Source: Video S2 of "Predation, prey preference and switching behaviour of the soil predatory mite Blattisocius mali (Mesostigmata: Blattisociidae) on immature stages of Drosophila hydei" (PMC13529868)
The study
The authors put single females of the predatory mite B. mali, reared on flies or on acarid mites, into small cages with eggs, larvae or pupae of wild-strain D. hydei, and measure predation, prey-stage preference and switching.

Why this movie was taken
It belongs to side observations of prey behaviour and distribution inside the cages, made alongside the switching tests. It films second-instar larvae about 4 h after a B. mali female was released. The cage is a conical hole in a 4 mm plexiglass plate (12 mm wide at the top, 5 mm at the bottom), with white filter paper below and a glass cover slip above. Single greyscale view; no fluorescent markers. Predator type, other prey present, frame interval and playback speed are not stated; no scale bar or clock is visible.

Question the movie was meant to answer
Where in the cage are the second-instar larvae, and how do they move and behave relative to one another?

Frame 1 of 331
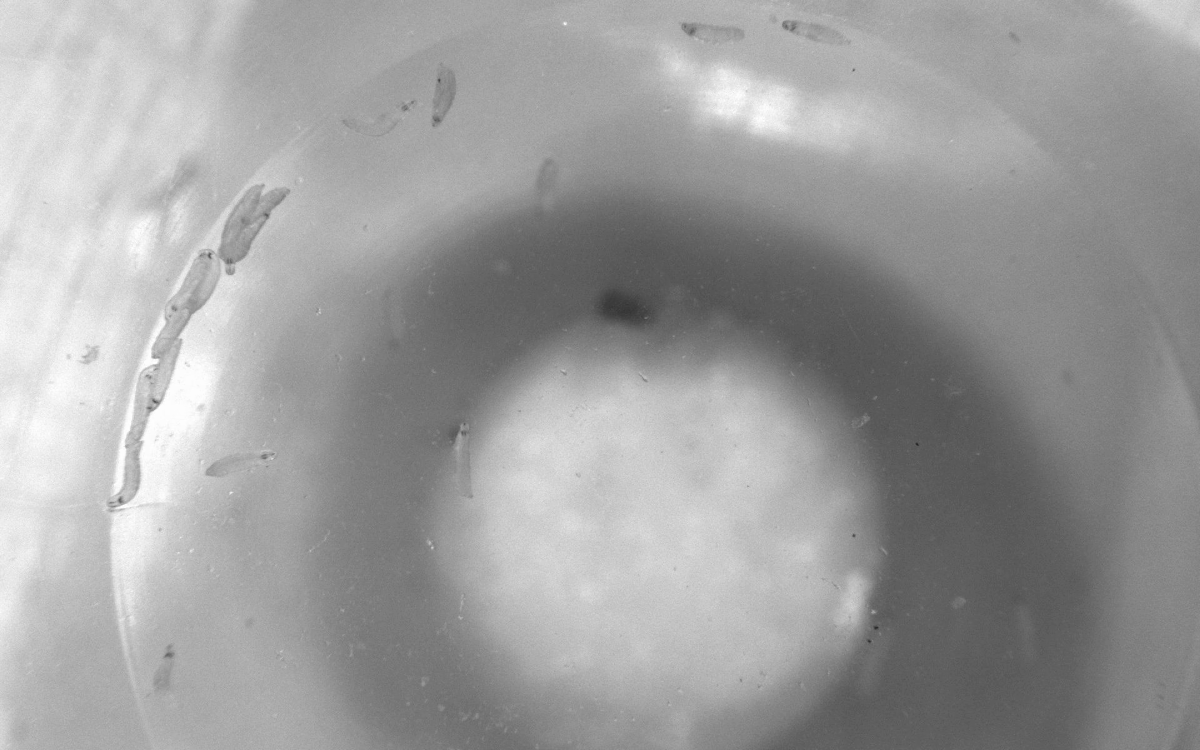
The system is a group of second-instar *Drosophila hydei* larvae confined with one predatory *Blattisocius mali* female for about four hours. Each larva is a soft, legless, hydrostatic tube. Fly larvae in general crawl by peristaltic waves of body-wall muscle, gripping with ventral denticles and anchoring with the mouth hooks, while sensory neurons in the head and body wall detect odours, touch, moisture and noxious contact. The movie asks where these larvae settle in the cage and whether they move independently or in relation to one another.

At this moment the larvae are unevenly spread. Several are packed end to end and side by side in a curved file where the sloping wall meets the cover slip, with two or three bundled at one end of it. Others lie singly around the upper cage, and few are visible over the filter-paper floor. The dark mouthparts showing through the transparent cuticle mark many of the heads, and neighbours do not all face the same way. Contact-seeking, a moist film in the corner or mutual attraction could each produce this file; avoidance of the mite is also possible, but one frame cannot separate them. I cannot identify the mite with confidence: the dark, defocused body beside the floor could be something else.

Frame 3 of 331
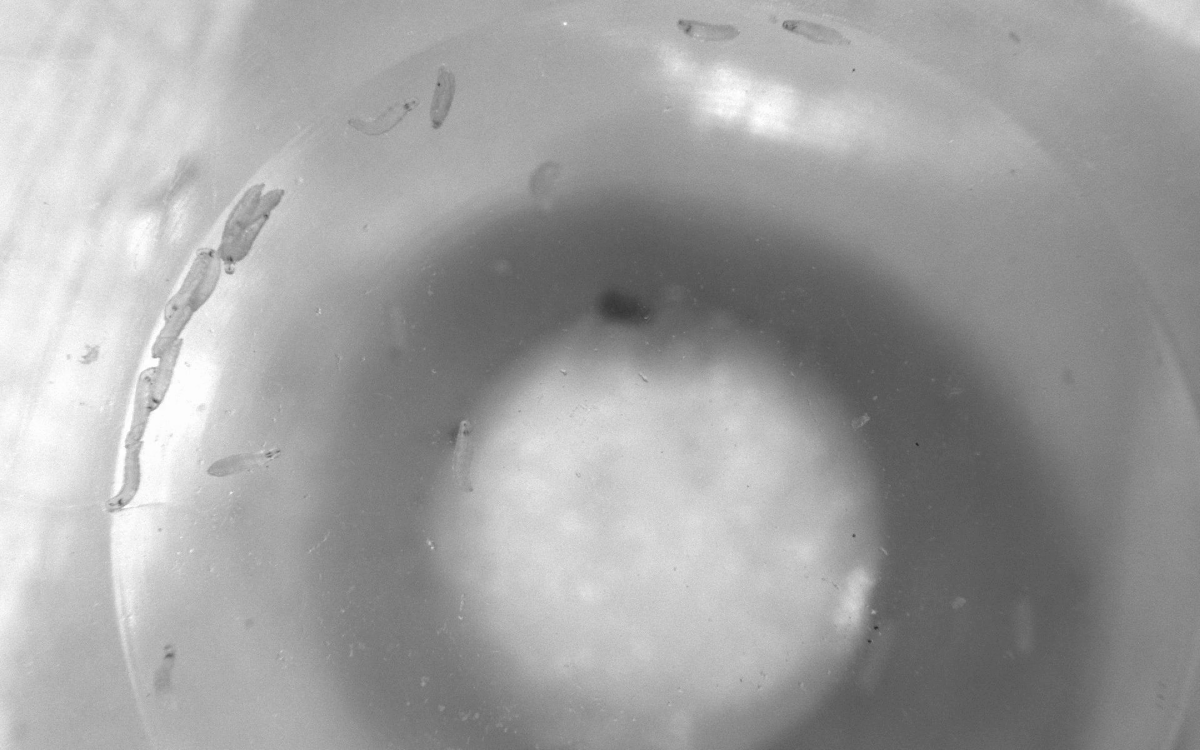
The lone larvae are active while the file along the rim holds its place, so the larvae are behaving differently depending on where they are. The larva inward of the file creeps head-first toward the cage centre by a small fraction of its length. Near the upper rim, a curved larva draws its tail up while its head stays almost in place beside a neighbour. The larva seen against the floor's edge also shortens from the rear; its mouthparts are sharp while the floor is blurred, so it is probably well above the paper, under the cover slip. Tail-first shortening with a held head fits the tail-to-head contraction wave that drives crawling in *D. melanogaster* (PMC9199175), although there the head and tail also move together during part of each stride. Another larva on the wall bends into a hook, probably a head sweep or turn.

In the file, neighbours keep their contacts and order, with only slight shifts in the end bundle. They could be resting, feeding on moisture or simply wedged; stillness alone does not show attraction. The dark body by the floor has not moved, so its identity remains open.

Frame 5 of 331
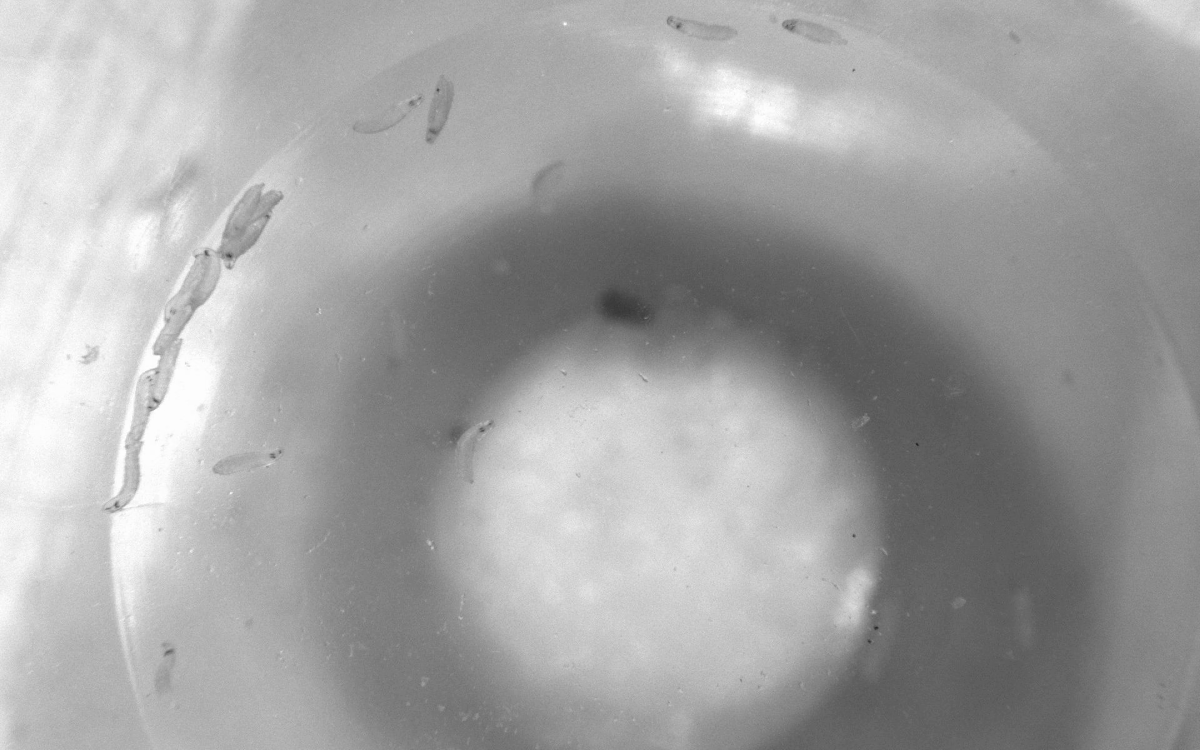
The larva seen against the floor's edge is now steering: it swings its head end inward, then extends along the new heading while its rear is drawn up behind, so a straight body becomes a curve. In *D. melanogaster* larvae, such bends come from stronger muscle contraction on one side of the front segments and often accompany sensory sampling (PMC3156121); the cue here is unknown.

Other lone larvae keep crawling in different directions. One at the upper rim reaches head-first along the rim, and the one inward of the file creeps farther toward the centre. Of the upper-left pair, one slides inward while the curved one advances its head toward its neighbour's flank, which could be an approach or chance crossing of paths.

In the file, the larva at the lower end stretches its head slightly outward, but neighbours keep their order. Its members can therefore move their heads without leaving, which argues against complete immobility but not against wedging.

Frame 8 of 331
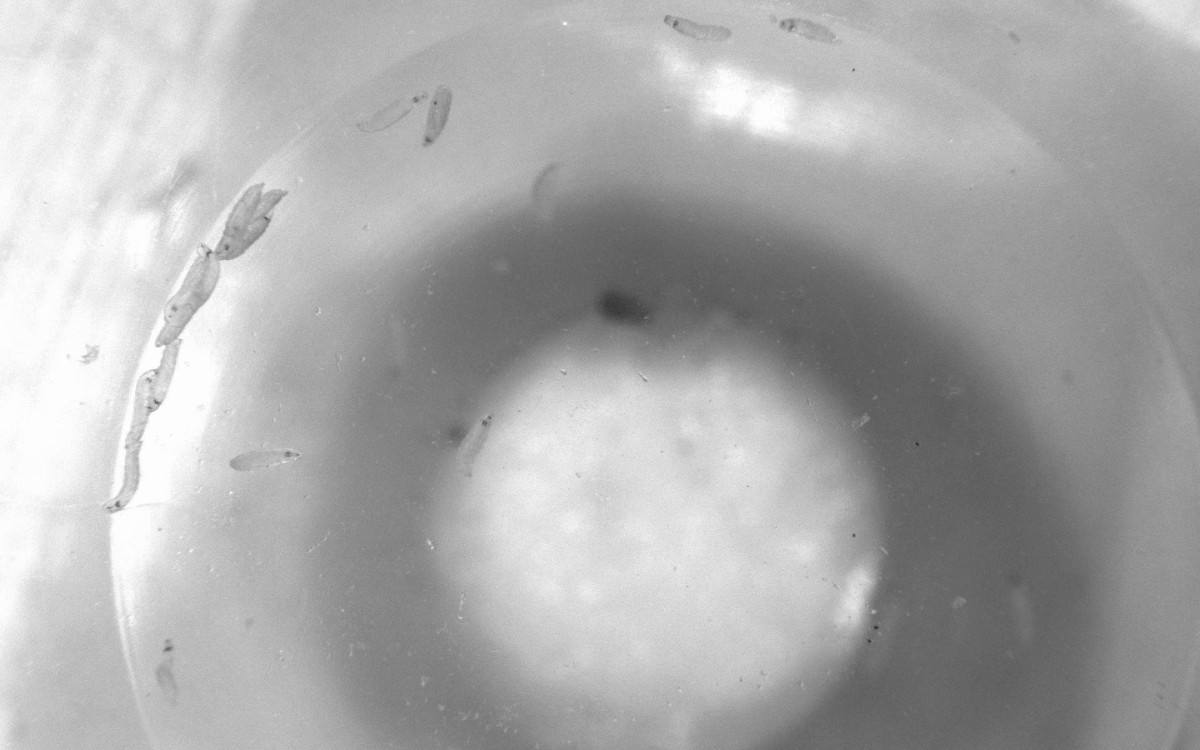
The file is not inert: its members make small local movements while keeping their places. In the end bundle, the head that stuck out beside the next larva, away from the rim, is drawn in midway through the interval and its mouthparts swing toward the rim, while the bundle's free ends shift slightly outward. That larva's neighbour keeps its head bent beside the bundle, while the rear tip farther down the same cluster narrows and draws up. Muscles pulling in the front segments could retract the head after probing or touch, but a crowded crawling stroke is equally possible. The larvae are therefore not completely trapped, though wedging could still limit them.

The larva inward of the file travels about a quarter of its length toward the centre, and the one seen against the floor's edge straightens on its new heading, completing its turn. The two upper-rim larvae creep the same way without closing their gap. In the upper-left pair, one slides inward while the other draws up its tail without following, which weakens the idea of attraction there.

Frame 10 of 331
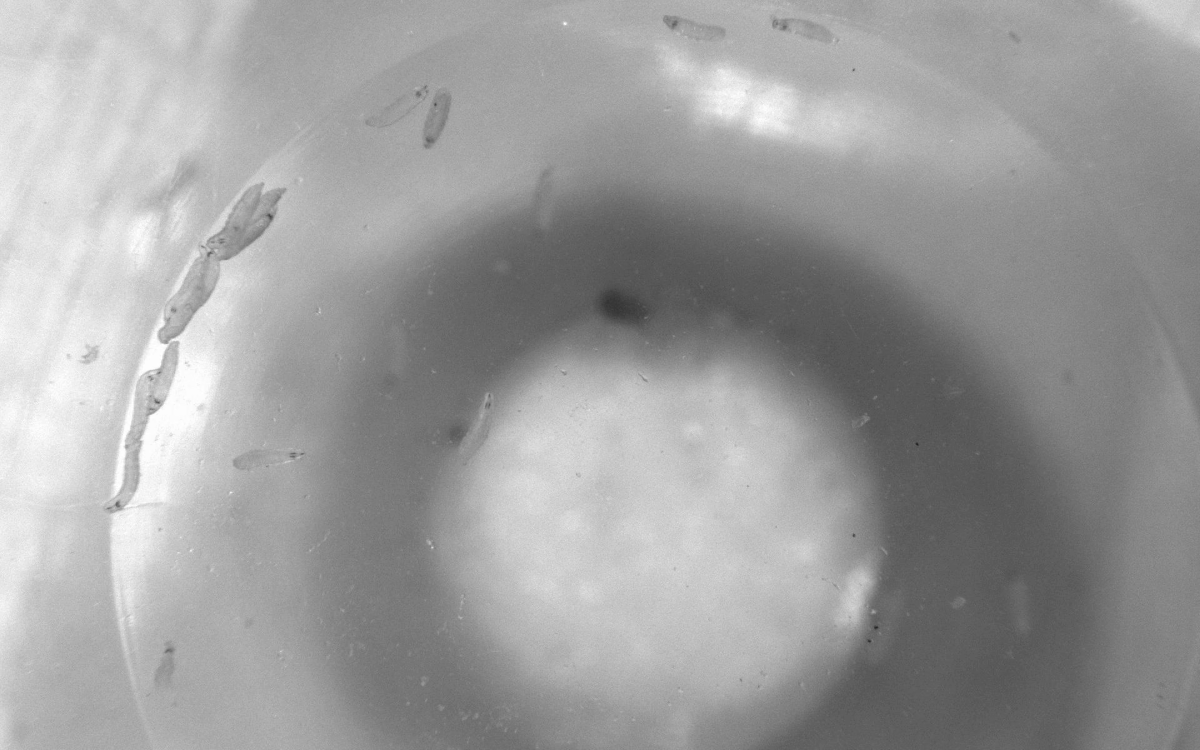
The head retracted earlier in the end bundle reaches out again, now on the rim side, and meets the neighbouring larva's head, while the bundle's rear ends stay nearly in place. Retraction, a change of side and renewed extension without net travel suggest probing by a larva that can steer its head inside the bundle; crawling strokes blocked by crowding remain possible. Farther down, one larva's tip draws up and rounds off, opening a narrow gap, so contacts within the file can loosen without anyone leaving.

The lone larvae are at different phases of crawling. The one seen against the floor's edge advances head-first on its new heading, while the hooked wall larva straightens. Along the upper rim, the leader draws up its rear as the larva behind extends its head, leaving their spacing little changed. The low wall larva shortens from the rear.

In the upper-left pair, the curved larva keeps advancing along its own line, and its head now comes level with the rear of its neighbour, which is sliding away inward. Contact-seeking is not excluded, but a chance crossing explains this at least as well.

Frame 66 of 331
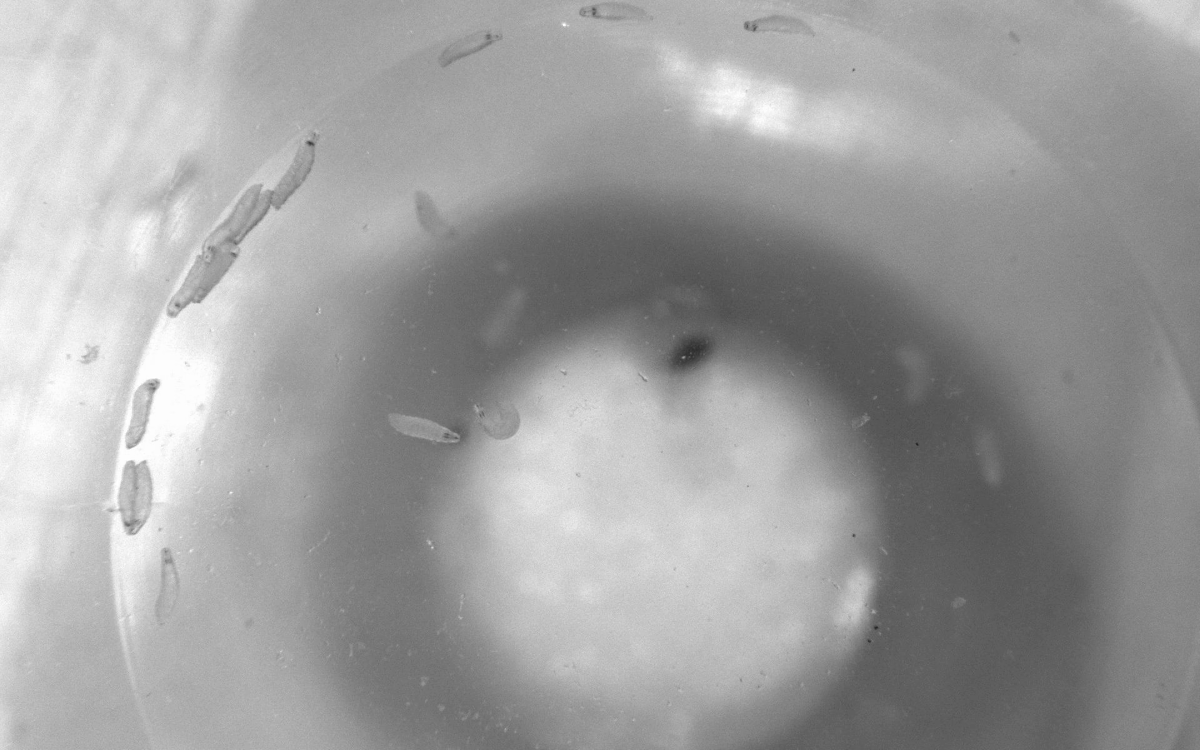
The larvae keep using the rim, but the file proves to be a changing aggregation. It has lengthened at its upper end, where one larva from the end bundle has crawled out head-first, and split farther down, leaving one larva alone above two lying side by side. Its members can therefore slide and separate, so permanent wedging no longer explains the file. The low wall larva has turned and crawled up into sharp view, heading for the lower pair, so larvae also arrive. Attraction to the rim or to neighbours remains possible.

The upper-left pair has dispersed: one goes to the rim, while the other grows blurred as it climbs down the wall. The two upper-rim larvae have drawn apart as the leader outpaced the other. Neither pair supports sustained following.

The larva seen against the floor's edge makes three tight C-shaped turns, near frames 30, 48 and 64, ending curled with another larva's head close by. The first two came with that larva still about a body length or more away, so repeated reorientation fits better than a defensive bend to touch; no rolling is seen.

The dark body is alive and probably the mite: it stays put until about frame 18, walks about half the floor's width along its edge, stops, then starts back. No attack is visible.

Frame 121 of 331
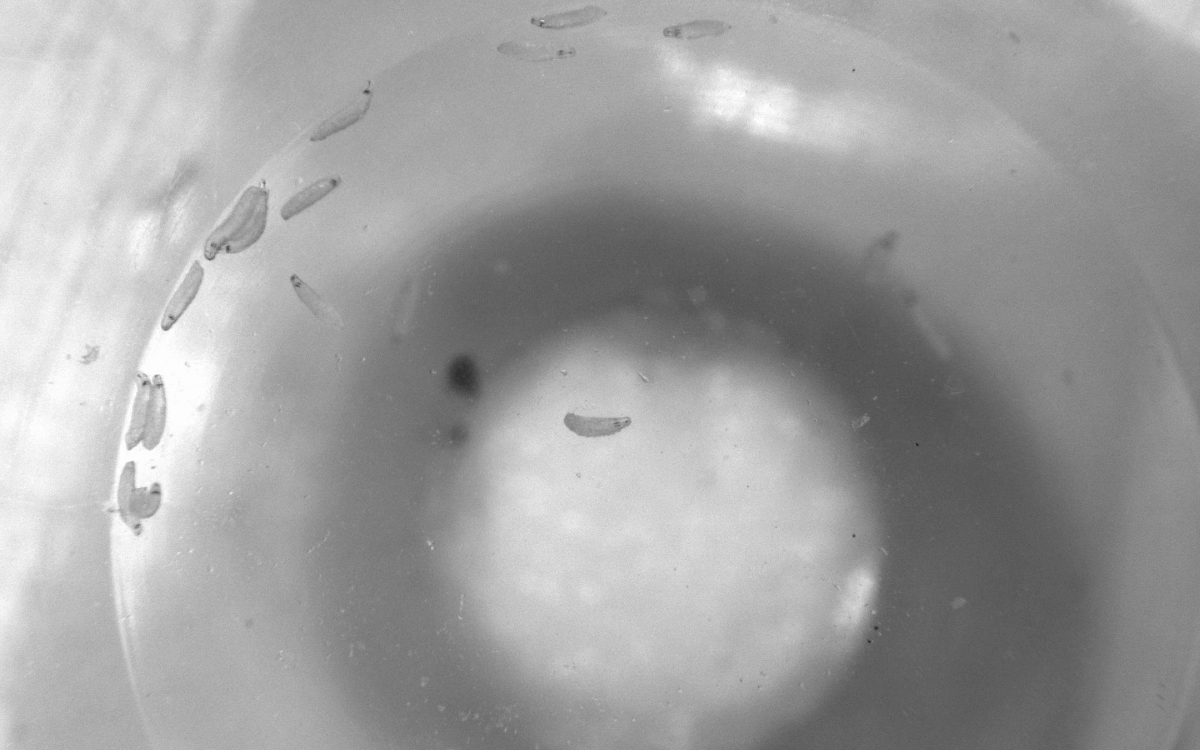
The larvae are continually breaking up and re-forming small groups along the rim: the long file is now clusters of two or three with single larvae between them. At the lower end, the larva that climbed up meets a pair member head to head, slides along the pair, then moves on to lie beside the lone larva above. One larva touching the upper cluster crawls away head-first and opens a clear gap, while its neighbours stay bundled. Fission–fusion like this suggests that the rim, perhaps its moisture or edge contact, holds larvae more reliably than any particular neighbour.

The curled larva straightens and slides flank to flank past the larva facing it, and each crawls on. One now heads out toward the rim groups; the other, the larva that has crept inward since the start, crosses above the paper. So the curl was part of a reversal, and touch did not repel either larva. Both are sharp while the floor is blurred, so they are probably crawling under the cover slip.

The dark body has walked back along most of the floor's width and paused by about frame 105, passing close to the outbound larva in projection but lower down. Scaled to the 5 mm floor it is roughly half a millimetre long, strengthening its identification as the mite. Most larvae thus seem to lie above it, but avoidance is unproven and no attack is visible.

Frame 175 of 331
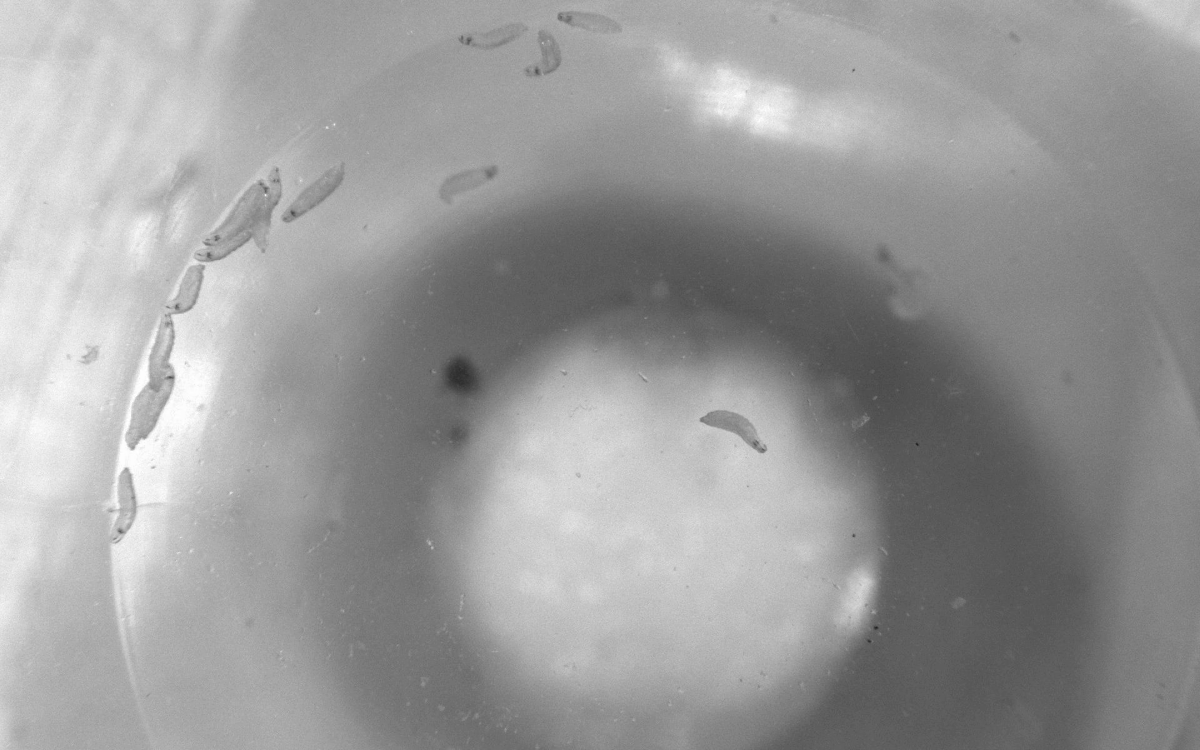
The rim aggregation is re-forming: the scattered clusters have closed into a nearly continuous chain, with one larva apart at the lower end. It also gains members. The larva that had reversed over the floor's edge completes its crawl outward, pushes its head into the upper cluster near frame 130 and stays there, its body sticking out. A second larva, which had moved off along the rim, folds into a hairpin, comes back and creeps head-first toward the same cluster. Two returns by active crawling fit attraction to the group or its site better than passive trapping. Against this, the other larva that had left turns away down the wall and blurs.

Within the chain, two larvae facing opposite ways extend until their heads meet, and they stay in contact or nearly so without obvious recoil. Head chemosensory and touch organs probably register such contacts, but crowding along a narrow edge could produce them without attraction.

The larva above the paper has moved across, then bends its head aside and steers onto a new heading, apparently independently of the chain. A blurred larva deeper on the opposite wall also bends, so not all larvae are under the cover slip.

The presumed mite sits where it had paused; no pursuit is visible, and the larvae's regrouping cannot be tied to its approach.

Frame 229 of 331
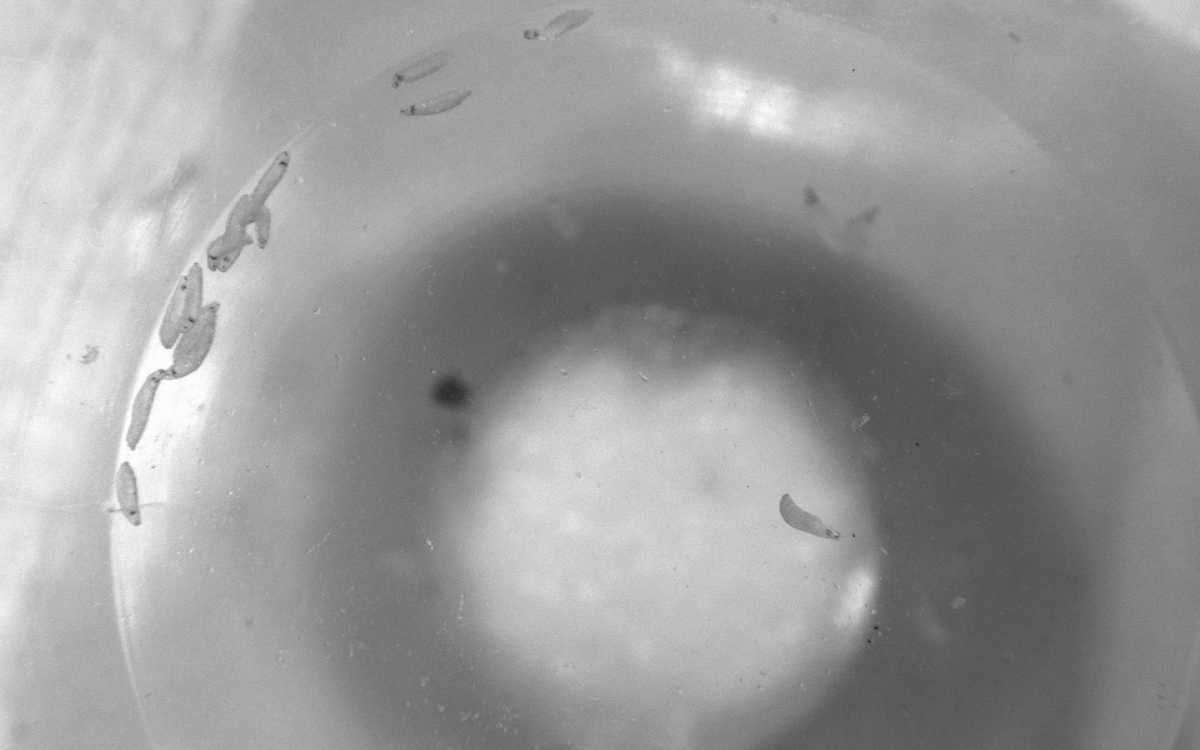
The larvae keep remaking their groups along the rim, now by sideways packing: the near-continuous chain has condensed into two tighter bundles and a lone larva at the lower end. The larva that was creeping toward the upper bundle did not stop there. It slid along that bundle's flank, went on past it and packed into the lower bundle, beside a larva that had moved out to meet it near frame 211. It therefore chose, or was stopped by, one group after passing another, so contact alone does not make a larva settle. In the upper bundle, members turn within the pile until heads point both ways. One keeps its head against the lower bundle, then swings it inward beside a neighbour's, opening a gap. At the lower bundle's other end, two heads stretch together and stay in contact or nearly so. Touch or taste may guide this, but shared use of the edge still suffices.

The larva above the paper bends its head sharply aside, then extends along the new heading and straightens, steering independently. Three upper-rim larvae have shifted toward the file, two now side by side, perhaps following the edge rather than each other.

The presumed mite has barely moved; no pursuit is visible.

